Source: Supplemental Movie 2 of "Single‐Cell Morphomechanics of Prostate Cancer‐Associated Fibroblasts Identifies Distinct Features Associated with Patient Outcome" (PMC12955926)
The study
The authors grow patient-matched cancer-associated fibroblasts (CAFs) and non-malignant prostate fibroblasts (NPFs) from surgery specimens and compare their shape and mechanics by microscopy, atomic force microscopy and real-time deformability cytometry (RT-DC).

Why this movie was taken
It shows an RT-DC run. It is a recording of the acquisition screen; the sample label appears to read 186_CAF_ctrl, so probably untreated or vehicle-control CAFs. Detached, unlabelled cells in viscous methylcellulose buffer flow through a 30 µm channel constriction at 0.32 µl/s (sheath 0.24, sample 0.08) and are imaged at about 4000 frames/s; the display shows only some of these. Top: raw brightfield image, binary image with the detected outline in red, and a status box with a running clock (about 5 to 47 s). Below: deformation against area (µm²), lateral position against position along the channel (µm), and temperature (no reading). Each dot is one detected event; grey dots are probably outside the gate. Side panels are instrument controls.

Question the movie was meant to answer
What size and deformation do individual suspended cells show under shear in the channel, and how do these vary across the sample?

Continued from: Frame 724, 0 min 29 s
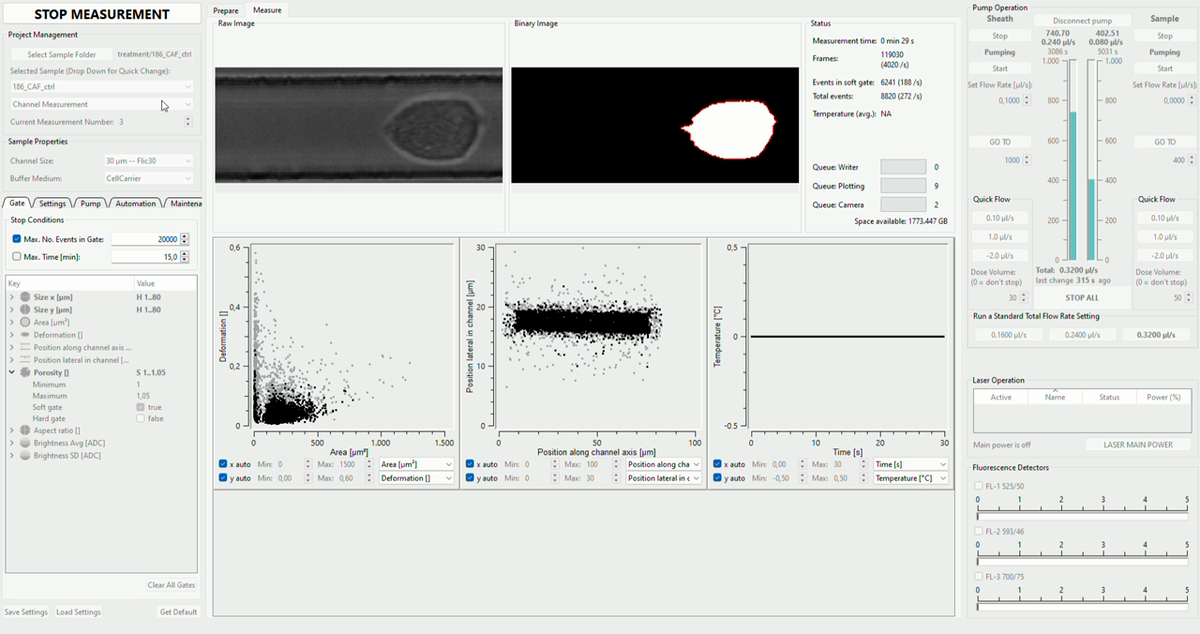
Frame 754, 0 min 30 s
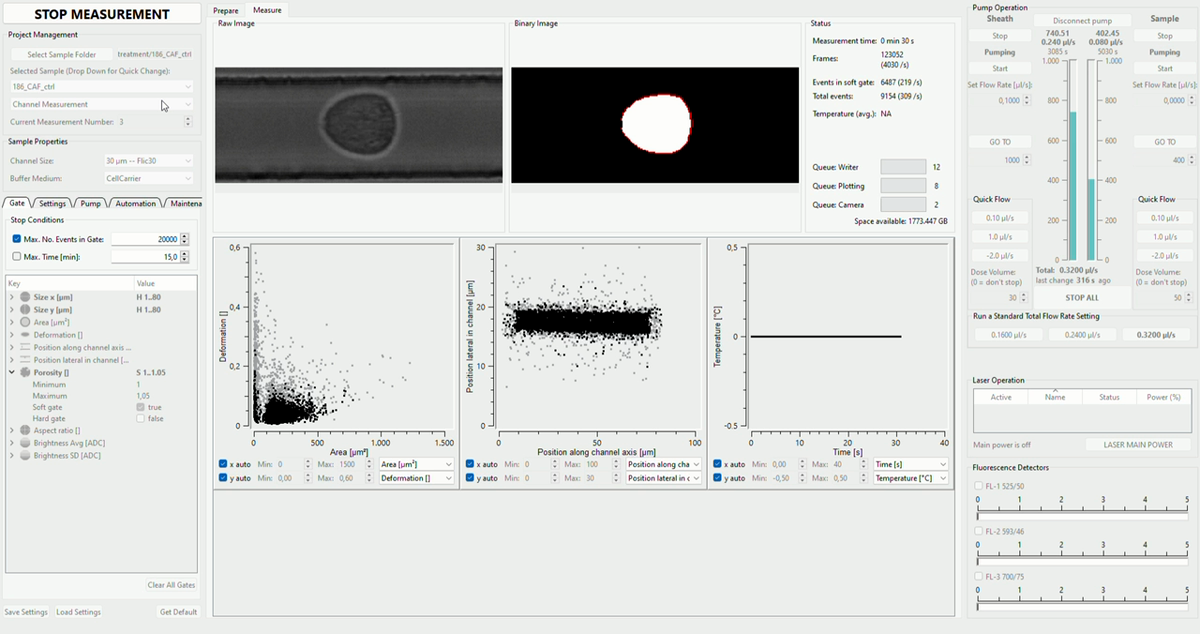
The current CAF is a large single cell that is much less elongated than the large cell before it. Both span about 18 µm of the channel, so their confinement is similar, but this one is only about 21 µm long, against 28 µm. Part of that gap was the earlier cell's pointed tip; the rest could be a stiffer cortex or interior, or a rounder resting shape. Its outline is smooth, so surface projections contribute little to its deformation value, and the narrower end faces the usual way.

A joined pair passed at about 30 s: a large body with a smaller one attached at its narrow end, the smaller carrying a fine point. The two were outlined as one object about 37 µm long, whose shape reports the join, not stiffness.

Smaller cells, about 14–17 µm long and 11–12 µm wide, ranged from nearly round to oval. The most oval is proportionally longer than the current cell although it should feel weaker shear. Size-dependent loading alone would predict the opposite, so resting shape or compliance must differ between them. A tiny particle, probably debris, also passed.

About 334 events arrived in 1 s (74% gated), and the main cluster held.

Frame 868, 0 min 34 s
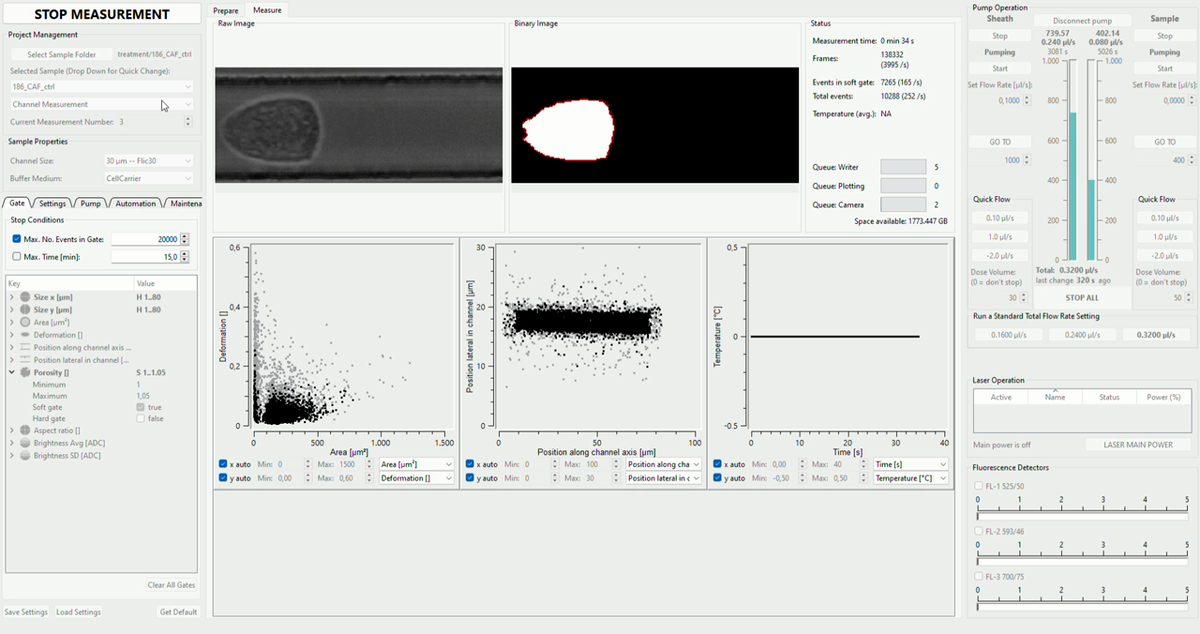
The flow is again drawing a large CAF into a bullet, about 27 by 18 µm with an area near 395 µm². It spans nearly the same channel width as the previous rounder cell but is about 6 µm longer, so similar confinement again gives different outlines. A more compliant cortex or interior, a longer resting shape or larger volume could explain this. The small nick in its detected nose is absent from the smooth brightfield edge and is probably a thresholding loss.

Joined and irregular bodies also passed. Two cells lay obliquely against each other at about 30 s, only one of them outlined, and a ragged body about 37 µm long passed at about 33 s, perhaps fused or damaged cells. A spindle-shaped cell bore a fine point at each end, and another had a beaded tip at the end opposite the usual nose. A teardrop of about 24 by 14 µm had a deeply notched outline but a continuous brightfield edge, so it gives no evidence of blebbing.

Because loose processes occur at both ends, they do not settle my guess that the nose leads.

About 1130 events arrived (69% gated), and the main cluster held.

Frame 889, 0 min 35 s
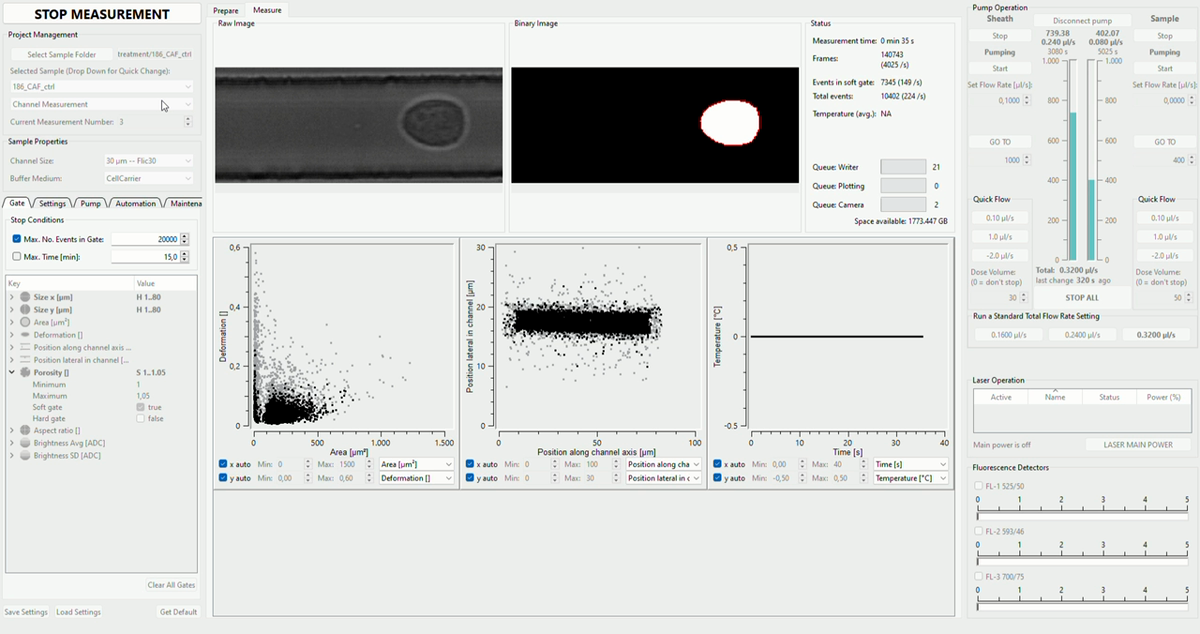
The flow is now carrying a run of mid-sized CAFs, and the current one is a typical member of the main cluster: single, granular, smoothly oval, roughly 18 by 13.5 µm with an area near 190 µm². It spans less of the channel than the large bullet-shaped cell before it, so its milder elongation is expected from weaker shear alone.

Three cells form a useful set because all are about 18–19 µm long and 13–14 µm wide. This cell and one earlier are smooth ovals with deformation near 0.02–0.03, while the third has a more pointed nose and scores nearer 0.04. RT-DC takes deformation from the convex hull (PMC5999349), so a point adds to it, whereas the nick in that cell's detected outline, absent from its brightfield edge, adds little. End shape can thus shift deformation at matched size without any necessary difference in compliance.

Three smaller cells, about 15–17 µm long, ranged from nearly round to tapered. Tapers appeared at both ends of the imaged stretch, which argues weakly against a shape transient confined to the entrance.

About 114 events arrived in 0.6 s (70% gated), near 190/s, probably patchy supply again; the main cluster held.

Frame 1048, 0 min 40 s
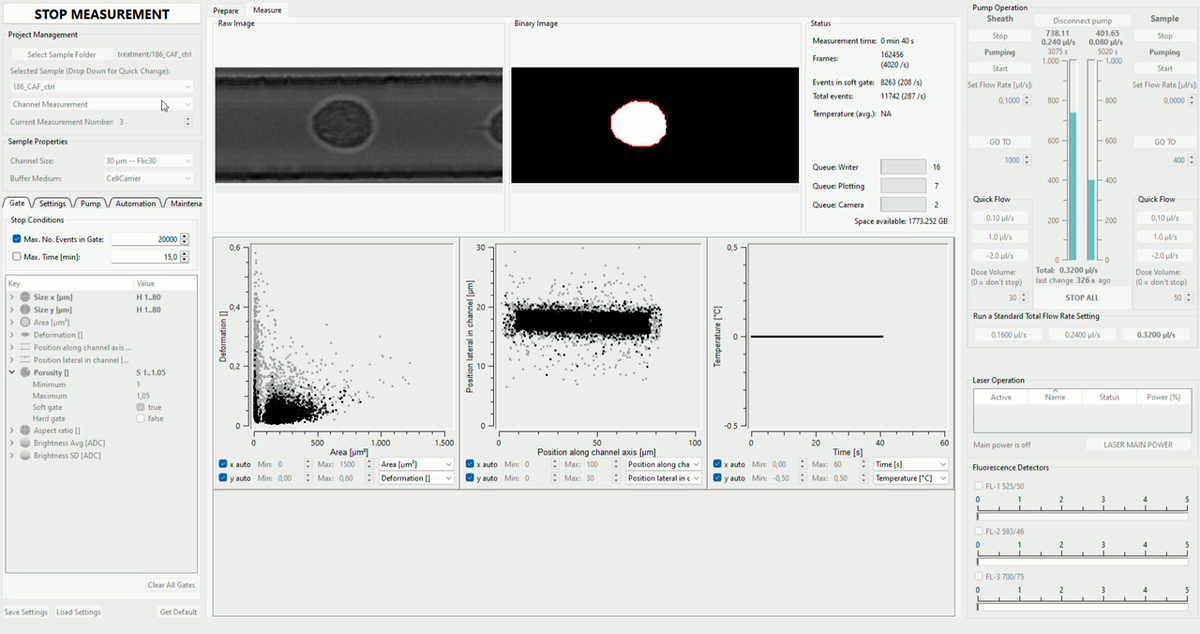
The flow is carrying mid-sized CAFs that keep varying in outline at similar size. The current one is compact, smooth and only mildly oval, about 16.5 by 14 µm. One passing just before it was equally long but only about 10 µm wide. That cell should feel weaker shear yet was more elongated, so compliance or resting shape probably differs between them.

Cells also kept arriving joined. A large cell carried a smaller one flattened against its back at about 35 s, and three cells passed in a chain at about 38 s; in both, only the front member by nose direction was outlined, as if it were alone. A large, ragged mass partly in view and a torn sliver about 34 µm long are probably damaged cells or debris.

Nearly every outlined cell still narrowed toward the usual end, but one clear teardrop pointed the opposite way, and fine threads or points occurred at either end. Flow may set the overall taper while leftover processes add their own points.

Twice, a second cell shared the imaged stretch about 40 µm away, close enough that flow disturbance remains possible.

About 1340 events arrived (69% gated) at roughly 250/s, and the main cluster held.

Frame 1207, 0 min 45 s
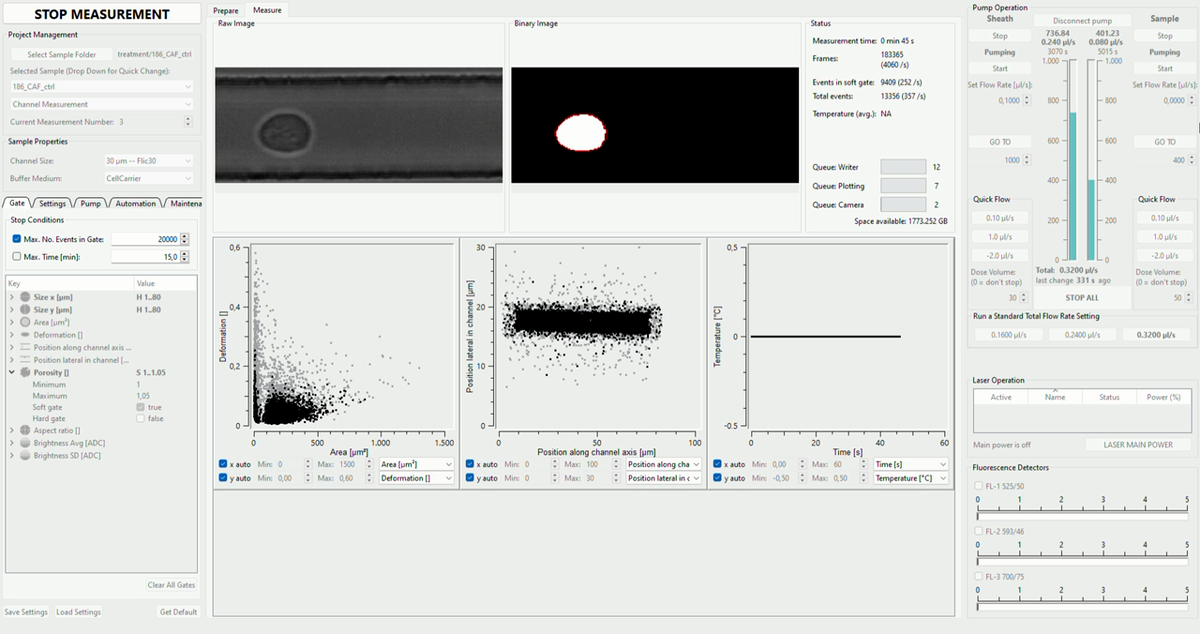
CAFs keep crossing the shear field in dense supply, and two of similar projected area (roughly 130 µm²) took different outlines. One was nearly round, about 13.5 by 12 µm, while the current cell is a smooth oval of about 15 by 11 µm. Two earlier cells closely matched the current one. Since the round cell should feel similar or slightly stronger shear, compliance or resting shape probably separates it from the ovals. The current cell also runs about 1.5 µm off the channel axis, where asymmetric shear could contribute.

Some apparent surface features come from outline detection. Two tapered cells about 21–22 µm long had a forked or notched nose in the outline, and a coarse-textured one lost a deep bite at its opposite side, yet all three edges were continuous in brightfield. They therefore give no good evidence of blebs. A fine thread from another cell toward its neighbour was real, probably a leftover process.

Several touching pairs passed with only one member outlined, and three cells once shared the imaged stretch, roughly 30–35 µm apart, so contact and hydrodynamic interaction can both affect shape. About 1610 events arrived at roughly 310/s (71% gated), and the main cluster held.

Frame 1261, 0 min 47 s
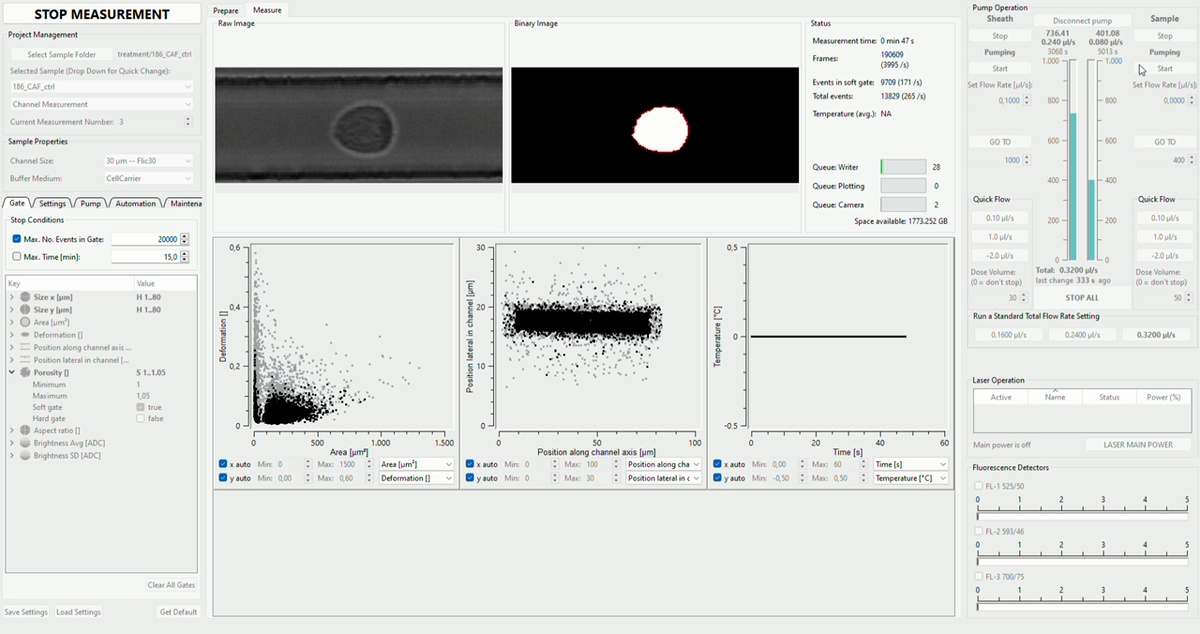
The flow is carrying CAFs of widely different size, and the larger ones are drawn out more. The current cell is mid-sized and only mildly tapered, about 17 by 14 µm, and several others of about 14–17 µm were likewise near 1.2–1.3 times longer than wide, so cells of similar size under similar shear can respond alike. Shortly before the current cell, two large CAFs passed, each about 28 µm long and 16–18 µm wide, one drawn to a sharp nose and the other a blunt bullet. Stronger shear in a fuller channel would help explain their elongation, with compliance and resting shape unresolved. All single outlines narrowed the same way. Some dark slivers, probably debris, also passed.

About 473 events arrived in roughly 1.8 s, but only 63% were gated. Gated events fell to about 167/s from about 220/s, while ungated ones stayed near 90–96/s, so thinner supply of smooth-edged events explains the dip better than a surge of debris; the interval is short.

Over the whole run, most gated cells stayed near 100–300 µm² with deformation below 0.1, while a sparser set extended to larger areas. That spread combines size, resting shape, surface features and compliance; judging whether CAFs are softer or stiffer needs matched NPFs and size-corrected analysis.

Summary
Detached prostate fibroblasts, probably untreated CAFs, cross a narrow channel in viscous buffer, where fluid shear deforms them, mostly without wall contact. Cortex, cytoplasm and nucleus should resist passively, because transit is far too short for active remodelling. The cells generally travel near the channel axis, but larger ones fill more of its width and feel stronger shear.

From 5 to 47 s the suspension delivered roughly 12,000 further events, reaching 13,829 in total, of which 9,709 (70%) passed the soft gate. Over most intervals gated events varied between about 165 and 265/s while ungated ones stayed near 75–100/s, so cell supply fluctuated more than debris. The main cluster stayed near 100–300 µm² with deformation below 0.1. Individual objects differed widely: a probable doublet at 8 s, a three-cell chain at 11 s, a small oval cell at 16 s, very large cells at 17, 20 and 23 s, a multicellular aggregate nearly filling the channel at 24 s, a coarse-textured cell at 29 s and further touching pairs and chains up to about 44 s. Near 47 s, large drawn-out cells and small, mildly elongated ones passed within the same second. Because each cell is probably seen only once, this variation lies between cells, not within one cell over time.

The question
The movie answers it partly. The deformation–area plots at 5, 20, 34 and 47 s show the distribution clearly: most gated cells lie near 100–300 µm² and below 0.1 deformation, with a sparse tail toward larger areas. Among about 300 displayed cells with smooth outlines, the typical one measured 17 by 12 µm with an area near 156 µm² and deformation near 0.03; cells above 300 µm² scored about 0.05. Near-zero-area events, probably mostly debris, scatter widely in deformation. Size alone does not set shape: at 21 and 22 s two cells of similar width were about 22 and 30 µm long. The movie cannot convert deformation into stiffness, because size, resting shape, end shape and contact with neighbours also contribute. It includes no NPF sample, so it offers no CAF–NPF comparison.

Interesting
1. Large cells spanning similar channel widths reached different lengths (21 versus 22 s; two cells at 29–30 s). Softer and stiffer subpopulations are possible, but differences in volume or resting shape could also explain it. Confidence in a mechanical difference is low to moderate. Imaging each cell before and inside the constriction, with and without actin disruption, would test it.

2. About 97% of displayed cells with smooth outlines narrowed toward the same end, more strongly in larger cells, although fine points sometimes sat at the opposite end (34, 37 s). Confidence that flow sets the taper is high. In other RT-DC work the bullet asymmetry grows from inlet to outlet (PMC6346011). In the companion wide-field recording of this sample, the imaged stretch adjoins a wide reservoir on the side the noses face; the taper is weaker far from that reservoir and persists in most cells within it. That reservoir is therefore probably the outlet, and the nose probably leads. Tracking single cells through the channel would settle it.

3. Touching pairs, chains and an aggregate recurred (8, 11, 13, 24, 38 s), often with only one member outlined, so contact-flattened shapes can be counted as single cells. Residual adhesion or re-adhesion is likely but not shown. Confidence that groups occur is high. Stronger dissociation and excluding events with close neighbours would test their effect.

4. Threads on some cells (14, 20, 42 s) are real and are probably leftover processes or attached fragments. Many notches (29, 31, 44 s) appear only in the detected outline. Because RT-DC takes deformation from the convex hull (PMC5999349), points can raise it, whereas notches mainly raise porosity. Membrane, actin and viability dyes would identify the true projections.

